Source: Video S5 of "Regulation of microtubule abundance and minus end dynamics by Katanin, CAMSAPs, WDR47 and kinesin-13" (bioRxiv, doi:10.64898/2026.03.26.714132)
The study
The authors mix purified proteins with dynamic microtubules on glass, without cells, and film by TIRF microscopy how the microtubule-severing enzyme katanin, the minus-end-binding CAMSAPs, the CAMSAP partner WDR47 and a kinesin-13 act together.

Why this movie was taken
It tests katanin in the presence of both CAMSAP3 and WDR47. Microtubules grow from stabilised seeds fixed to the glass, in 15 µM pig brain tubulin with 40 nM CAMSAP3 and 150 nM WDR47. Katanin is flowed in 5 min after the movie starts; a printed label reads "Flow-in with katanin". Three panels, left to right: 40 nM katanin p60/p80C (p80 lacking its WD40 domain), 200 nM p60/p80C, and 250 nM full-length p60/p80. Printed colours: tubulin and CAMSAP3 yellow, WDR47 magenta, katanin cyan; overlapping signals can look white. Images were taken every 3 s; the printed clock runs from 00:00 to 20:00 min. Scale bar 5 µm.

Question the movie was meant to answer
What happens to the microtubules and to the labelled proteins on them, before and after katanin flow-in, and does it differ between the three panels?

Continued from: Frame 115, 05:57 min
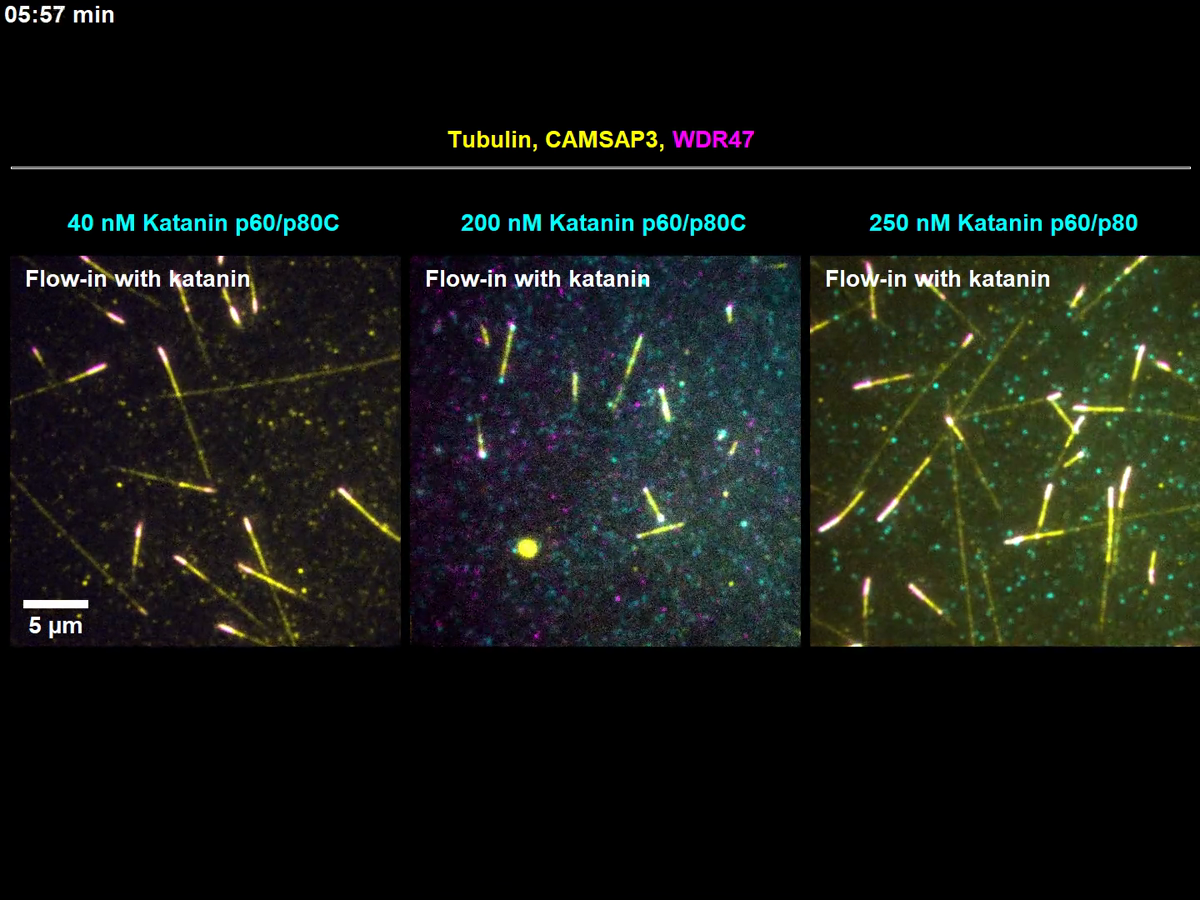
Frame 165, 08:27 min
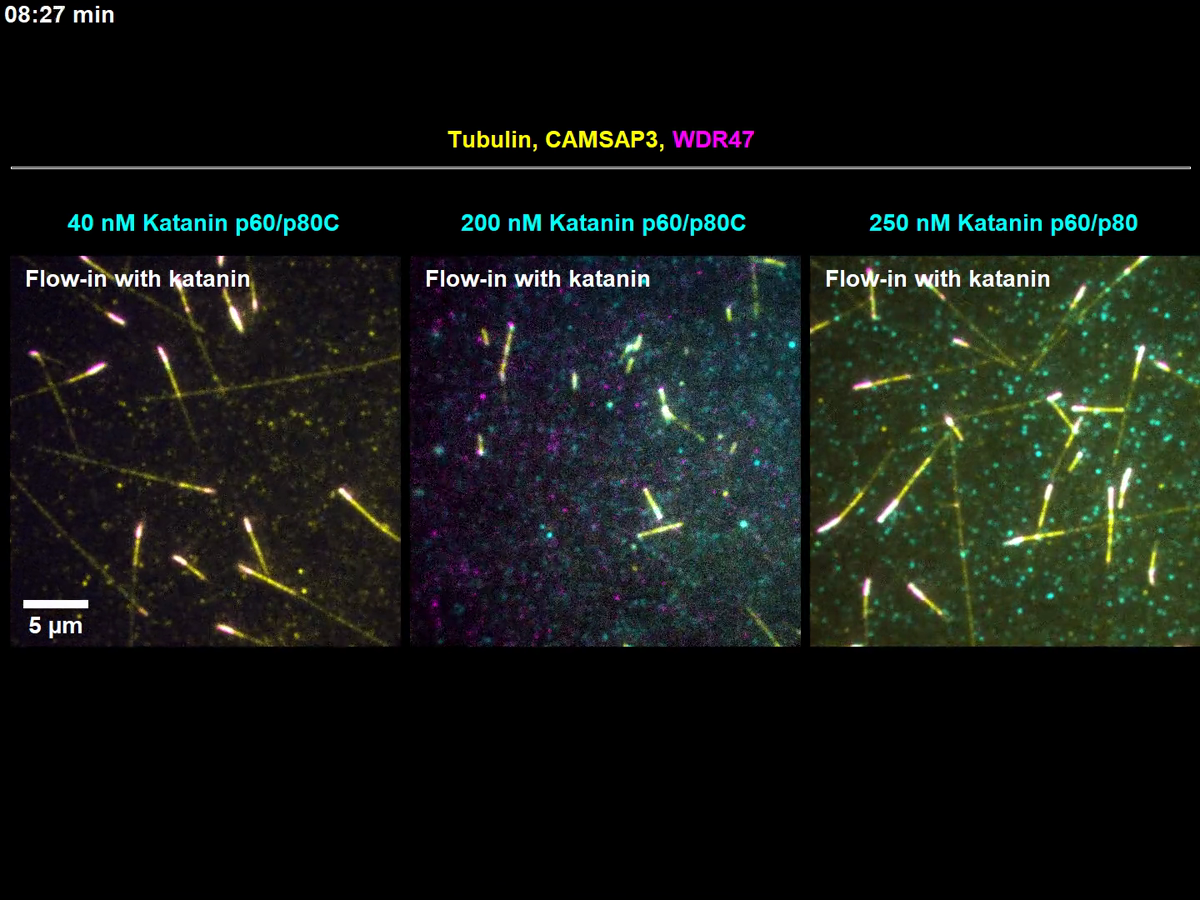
At 200 nM, p60/p80C is now breaking down microtubules that had survived its arrival. The long microtubule in the upper middle, which has already lost its cap, keeps its whole extension until 07:51. Within the next 6 s the extension is gone and a gap has opened inside the stabilised seed; by 08:03 the seed is an angled, katanin-rich piece and a separate remnant. Catastrophe alone should have spared the seed, so this is the clearest internal cut so far. A katanin-rich fragment lies beside its upper end from about 07:12 but is gone by 07:45, so contact with it is only a possible trigger. A shorter neighbour loses its extension and part of its seed by 08:27.

Attack is uneven: some WDR47 caps persist, and one katanin-bearing seed slowly elongates. Occupancy is therefore not enough to predict immediate destruction. The bright material at the crossed seeds changes orientation, strengthening the captured-fragment interpretation.

At 40 nM, extensions grow and vanish while capped seeds survive. Full-length katanin similarly leaves most seeds and caps intact despite more katanin spots on the glass, so minus-end protection appears largely maintained in both.

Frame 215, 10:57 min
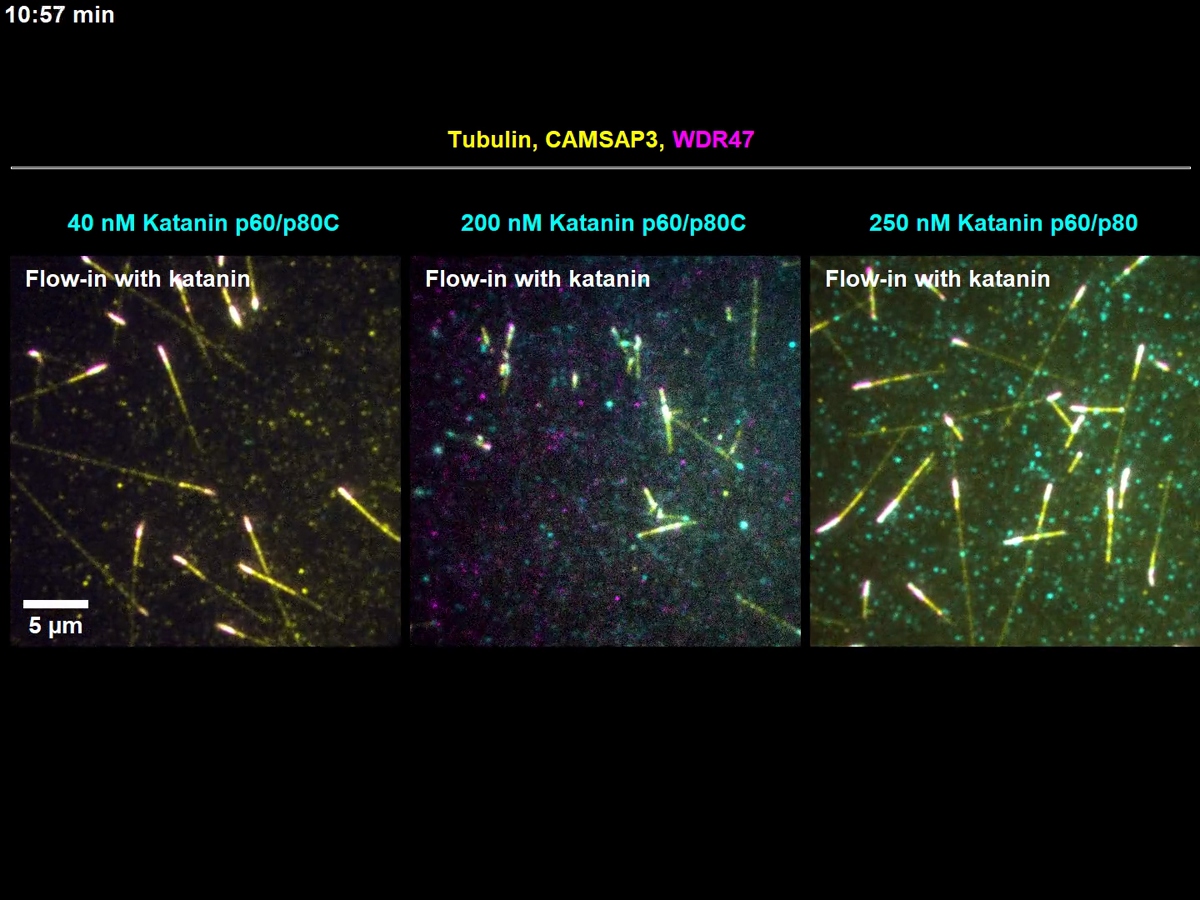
At 200 nM, p60/p80C is still breaking up microtubules, but several of the products also regrow, so severing here may redistribute polymer and make new growing ends as well as destroy lattice. The upper-left seed, whole and WDR47-capped until about 09:42, gathers katanin near its lower part by 10:06 and is in irregular pieces by 10:57. The upper-middle remnant becomes a katanin-rich cluster of diverging pieces, and a gap opens in the upper of the two neighbouring lower seeds.

Meanwhile the bright central microtubule gains about 2 µm on its shaft, mostly by 10:06, and its oblique extension also lengthens. Both continue through katanin-bearing material, so occupancy does not block assembly. A lower-left WDR47-capped piece pivots and later grows a faint extension.

At 40 nM, extensions cycle while caps persist. In the full-length panel most capped seeds persist. A complete WDR47-capped seed also arrives from solution: it touches a long extension at an angle from 08:39, leaves by 09:06, and returns at 09:24 to lie along the extension. It arrives whole, as bright as the original seeds, so it is a landed seed and not a freshly cut and capped segment.

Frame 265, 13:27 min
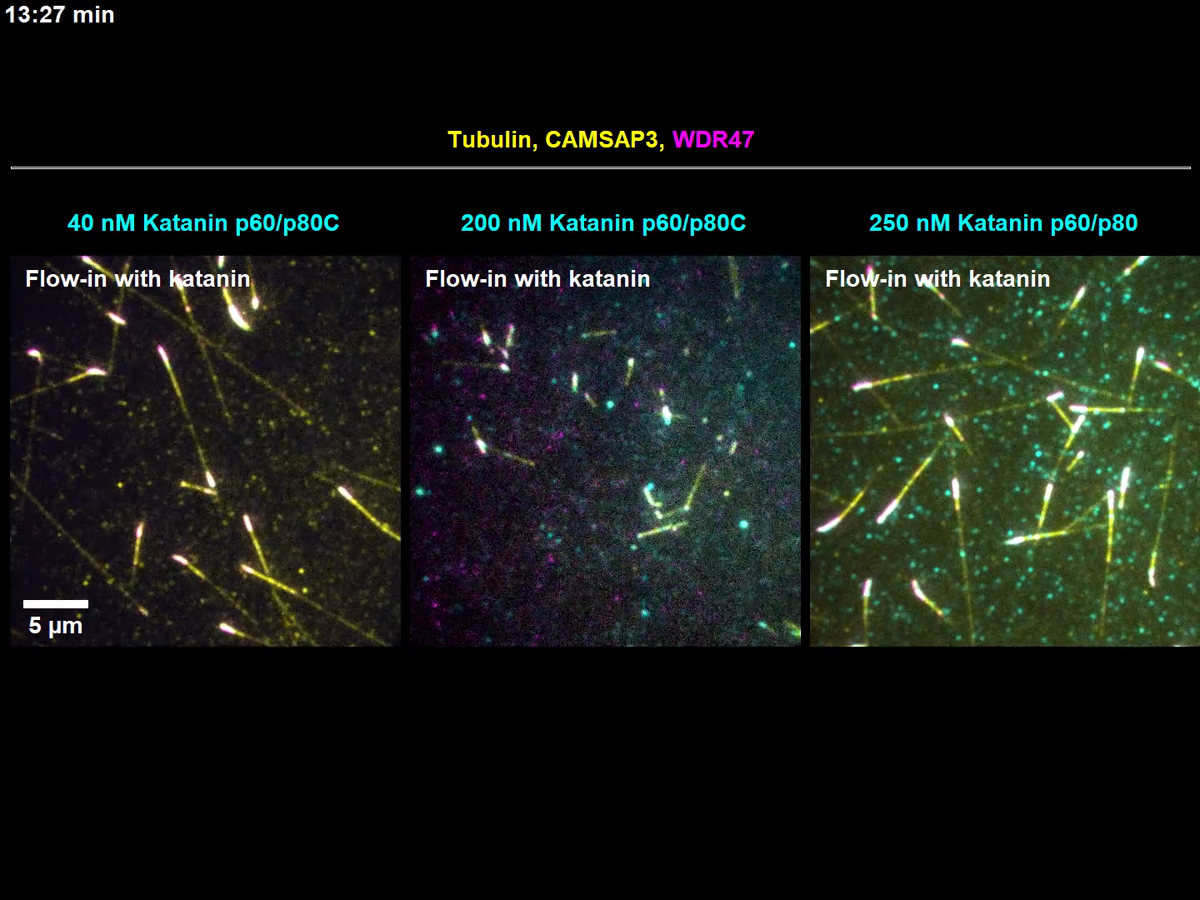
At 200 nM, p60/p80C is running destruction and regrowth in parallel, so polymer is redistributed into short pieces that reassemble, rather than simply lost. The bright central microtubule keeps its shaft and oblique extension until about 12:40, when katanin is concentrated at its lower end. By 12:57 that lower shaft and the extension are gone, leaving a katanin-rich stub. Its earlier elongation was thus temporary, and occupancy can precede loss by minutes. The upper-middle cluster also breaks into separate remnants.

Meanwhile, the lower-left WDR47-capped piece extends about 4 µm, and a remnant beside the crossed seeds sends out a similar new extension. These probably grow from plus ends of severed products. The lower seed gains about 3.5 µm by 13:03, then loses about 4 µm by 13:27; ordinary catastrophe could explain that.

At 40 nM most capped seeds persist, but one shows a likely cut: about 1 µm of its WDR47-bearing end disappears within 3 s at 12:12, and the new end soon regains WDR47 and regrows at an angle. A separate bright, WDR47-capped piece appears whole beside another seed between 11:48 and 11:51, so it probably landed. With full-length katanin, capped seeds persist while extensions cycle.

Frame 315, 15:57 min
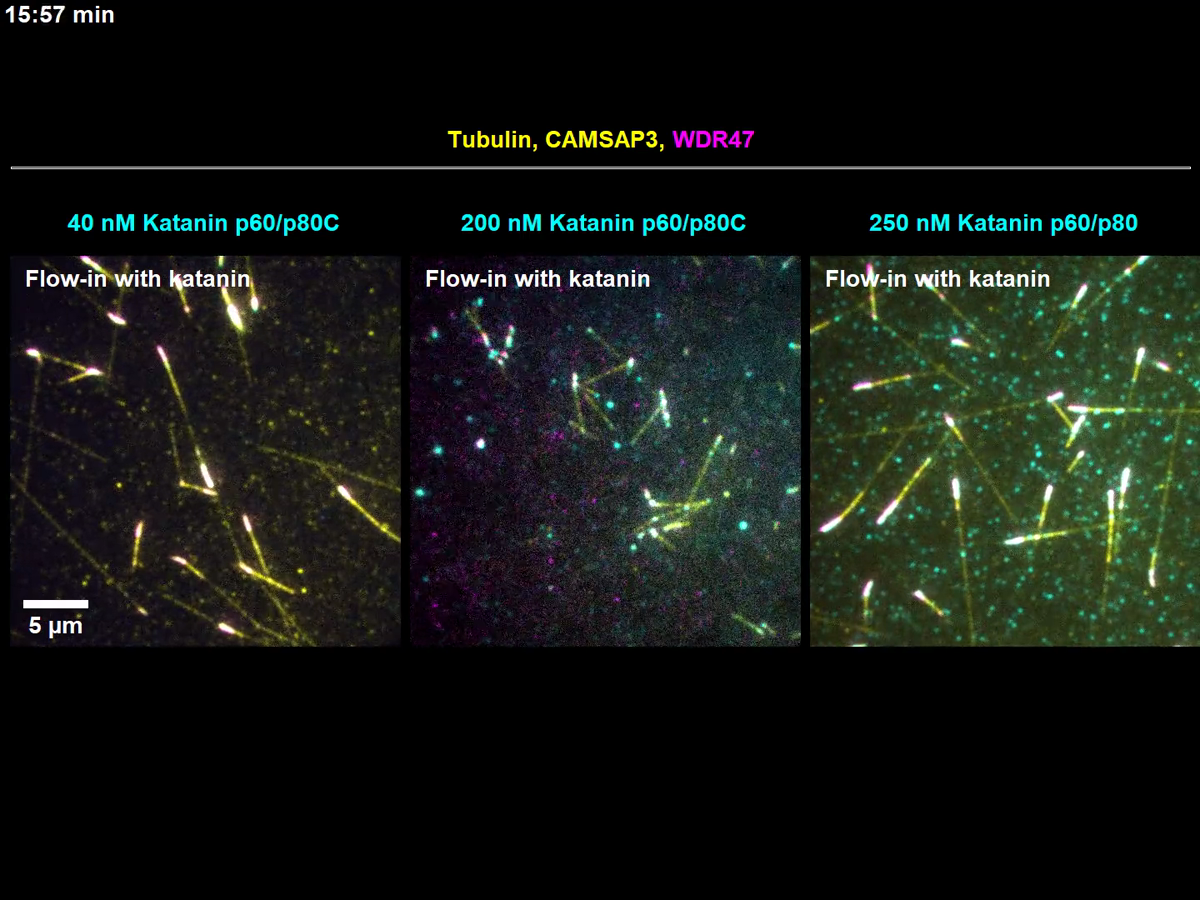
At 200 nM, p60/p80C keeps fragmenting microtubules while the fragments act as new templates, so filament number recovers even as individual pieces are lost. The lower seed gathers katanin at one end by 14:42 and is in several pieces by 15:06, with thin new extensions around it. The upper-middle remnants also send out extensions, forming a loose array by 15:57, and the katanin-rich central stub becomes a beaded piece with a new one. One extension beside the crossed seeds gains about 2.5 µm by 14:18, then stalls but persists. Its neighbour grows more slowly, carries katanin toward its far end at 15:33 and is mostly gone by 15:57.

The lower-left piece loses its extension by 14:18 and its shaft between 15:06 and 15:33, leaving a bright WDR47-bearing spot. The minus-end complex can thus outlast most of its lattice, probably on a very short remnant.

At 40 nM and with full-length katanin, capped seeds largely persist and extensions cycle, with no comparable fragmentation.

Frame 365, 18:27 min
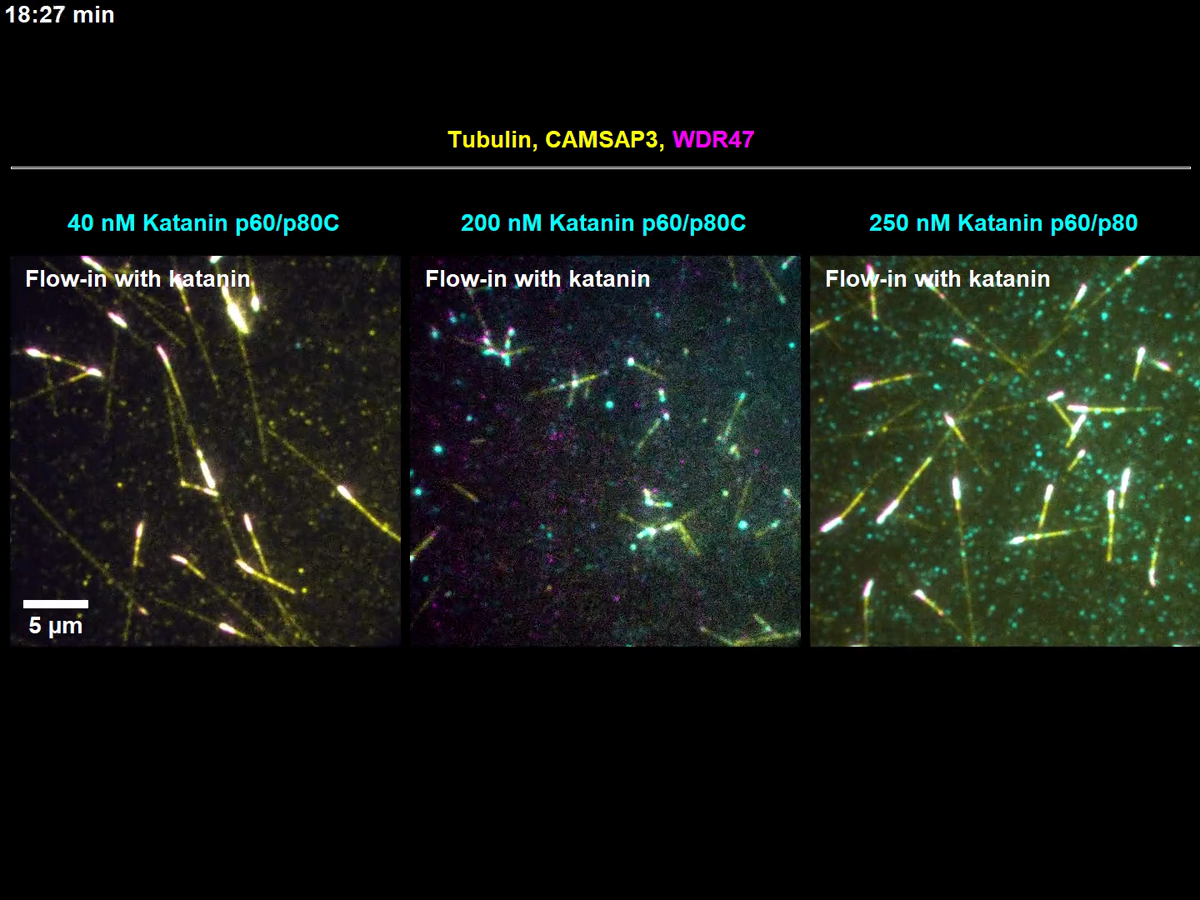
At 200 nM, p60/p80C still loses and regrows lattice, so the remaining pieces act as temporary nucleation sites instead of settling into a stable population. The beaded central piece lengthens its extension by about 4.5 µm, to 8 µm by 18:15, when katanin sits near its tip. The extension then recedes from the tip to about 3 µm within 12 s, a catastrophe-like loss. In the upper-middle array, cutting is clearer. An extension several micrometres long carries katanin near its base at 17:12, a gap opens there by 17:18, and the isolated outer segment persists until it is gone by 17:51, while the hub grows new arms. Internal severing is likely, with later disassembly or detachment of the cut segment.

The oblique microtubule beside the crossed seeds separates by 17:12 and is mostly gone by 17:36; its katanin-bearing remnant later regrows. The lower cluster becomes multi-armed. The isolated lower-left WDR47 spot disappears between 17:36 and 18:03, so persistence there was temporary. New filaments elsewhere may be landed fragments.

At 40 nM and with full-length katanin, most capped seeds persist while extensions cycle.

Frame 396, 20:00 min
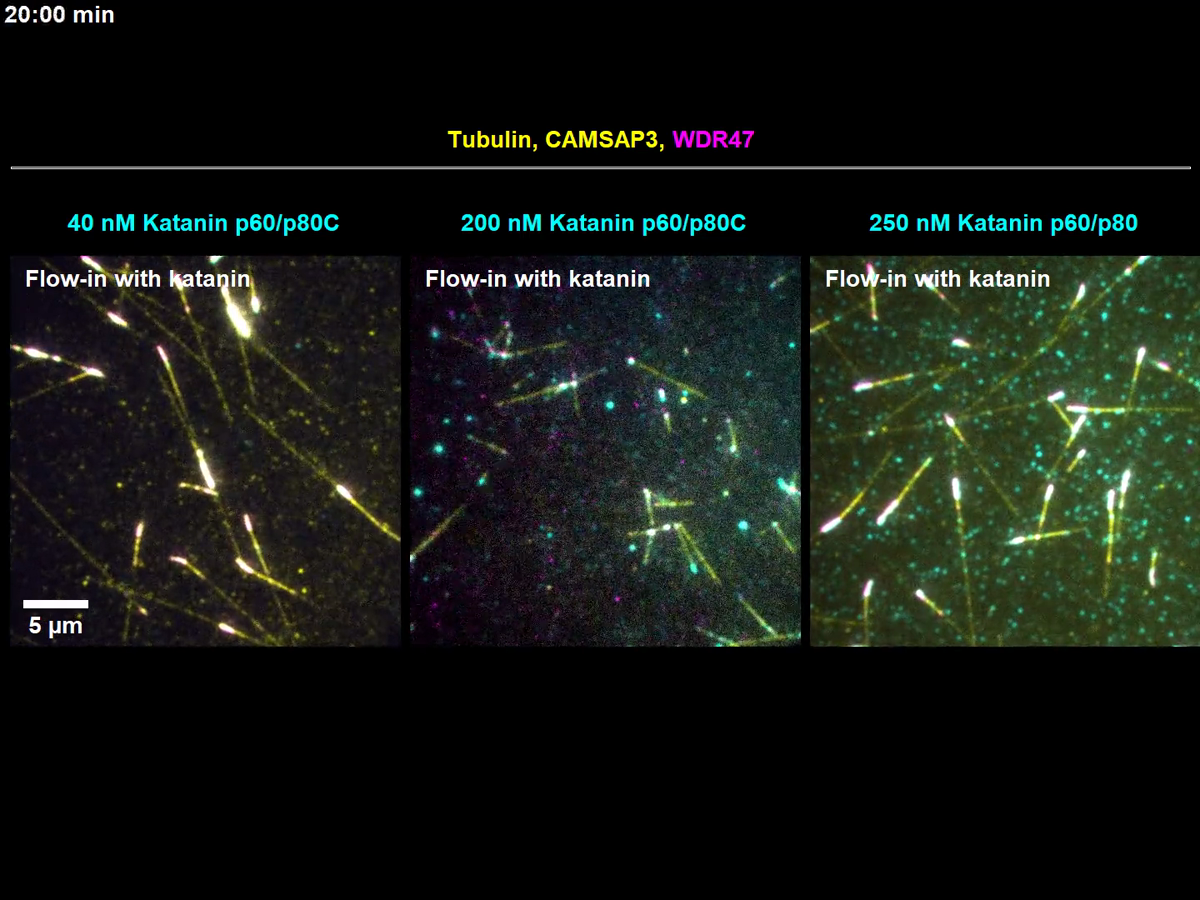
At 200 nM p60/p80C, regrowth outpaces visible loss in much of the field, so the surviving pieces still template assembly after about 15 min of katanin. The bright spot in the upper middle lengthens its extension by about 3.5 µm, or roughly 2 µm/min. The two parallel arms of the lower cluster roughly double, and the upper-left hub sends out an arm of about 5 µm. Katanin signal fades at that hub and in the lower cluster, perhaps through dissociation or bleaching; less bound enzyme could explain the growth.

Loss continues: an oblique microtubule on the right shortens to a stub by 19:15, and one lower-cluster arm vanishes after 19:45, where ordinary catastrophe would suffice.

At 40 nM and with full-length katanin, capped seeds persist while extensions grow and collapse; the brightest caps at 40 nM now carry several extensions, a hint of slow, local amplification. Over the movie, then, WDR47/CAMSAP3-capped microtubules mostly survive the low p60/p80C dose and the full-length enzyme but fragment at 200 nM. With CAMSAP3 but no WDR47, the same full-length dose and 40 nM p60/p80C both drive strong amplification in companion experiments, so WDR47 probably restrains cutting here; p80's WD40 domain alone does not explain the weak effect.

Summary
Before katanin, stabilised seeds grew and collapsed at one end, presumably the plus end. WDR47, presumably with CAMSAP3, held the opposite, minus end (00:00–04:42). Catastrophes removed extensions but left seeds and caps.

At 200 nM, p60/p80C first gathered at WDR47-bearing ends (about 05:00), then on some shafts. Minus-end complexes were the first stabilised structures to fail: three caps were lost between about 05:24 and 05:45, and one seed was eroded from that end. An internal cut split a seed at about 07:57. Through 20:00 most original seeds were reduced to katanin-rich remnants, yet these sent out new extensions, and polymer in the field ended at or above its pre-katanin level. Severing thus removed old lattice while creating short templates, a cycle of fragmentation and regrowth.

At 40 nM p60/p80C and with 250 nM full-length katanin, capped seeds persisted to 20:00 while extensions cycled. WDR47-bearing stretches slowly grew, most at 40 nM, where one minus end was probably cut (12:12) and quickly regained WDR47. The minus-end complexes therefore remained stable there, whereas at 200 nM they were progressively lost or rearranged.

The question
Largely answered. Before flow-in all three panels show dynamic plus ends and stable WDR47-bearing minus ends. Afterwards they differ. At 200 nM p60/p80C, katanin binds ends and shafts, caps come off, seeds break up and the pieces regrow (05:57, 13:27, 20:00). At 40 nM p60/p80C and 250 nM full-length katanin, capped seeds survive with little amplification. The paper's companion movies with CAMSAP3 but no WDR47 supply the contrast: 40 nM p60/p80C and 250 nM full-length katanin multiply microtubules into dense brushes, and 200 nM p60/p80C removes nearly all of them within a few minutes. WDR47 therefore most likely suppresses severing-driven amplification at the milder conditions and limits destruction at 200 nM.

Unresolved: whether WDR47 blocks katanin binding or cutting. White caps alone do not prove katanin binding, because tubulin/CAMSAP3 plus WDR47 can already look white; katanin's share at caps rises sharply at 200 nM, slowly with full-length enzyme and hardly at 40 nM. One field per condition, with unequal density, cannot separate the WD40 domain's effect from dose or preparation.

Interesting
1. Remnants at 200 nM become branched, multi-armed clusters (20:00). Severed pieces may be held together by katanin, CAMSAP3 or WDR47 and act as small nucleation centres. The clusters are clear, the mechanism is a guess. Test with labelled seeds, end-polarity markers, and omission of each protein.

2. At 40 nM, one WDR47-bearing end loses about 1 µm in 3 s and then regains WDR47 (12:12), and some bright caps later carry several extensions. Occasional cuts may be re-capped at once, giving slow local amplification. The striking new capped pieces beside existing microtubules are not evidence for this: they appear whole within seconds and probably landed. Confidence is moderate for the single cut, low for re-capping as a general response. Test with ATPase-dead katanin, and by counting cuts and landings separately.

3. At 200 nM, katanin-bearing lattice can elongate for minutes before breaking, as on the central microtubule lost by 12:57. Damage may need to accumulate, or tubulin incorporation may repair it for a while; lattice damaged by the related enzyme spastin is repaired by soluble tubulin (PMC13229199). Confidence in the delay is moderate, in repair low. Test by adding tubulin of a second colour after katanin and looking for incorporation within shafts.

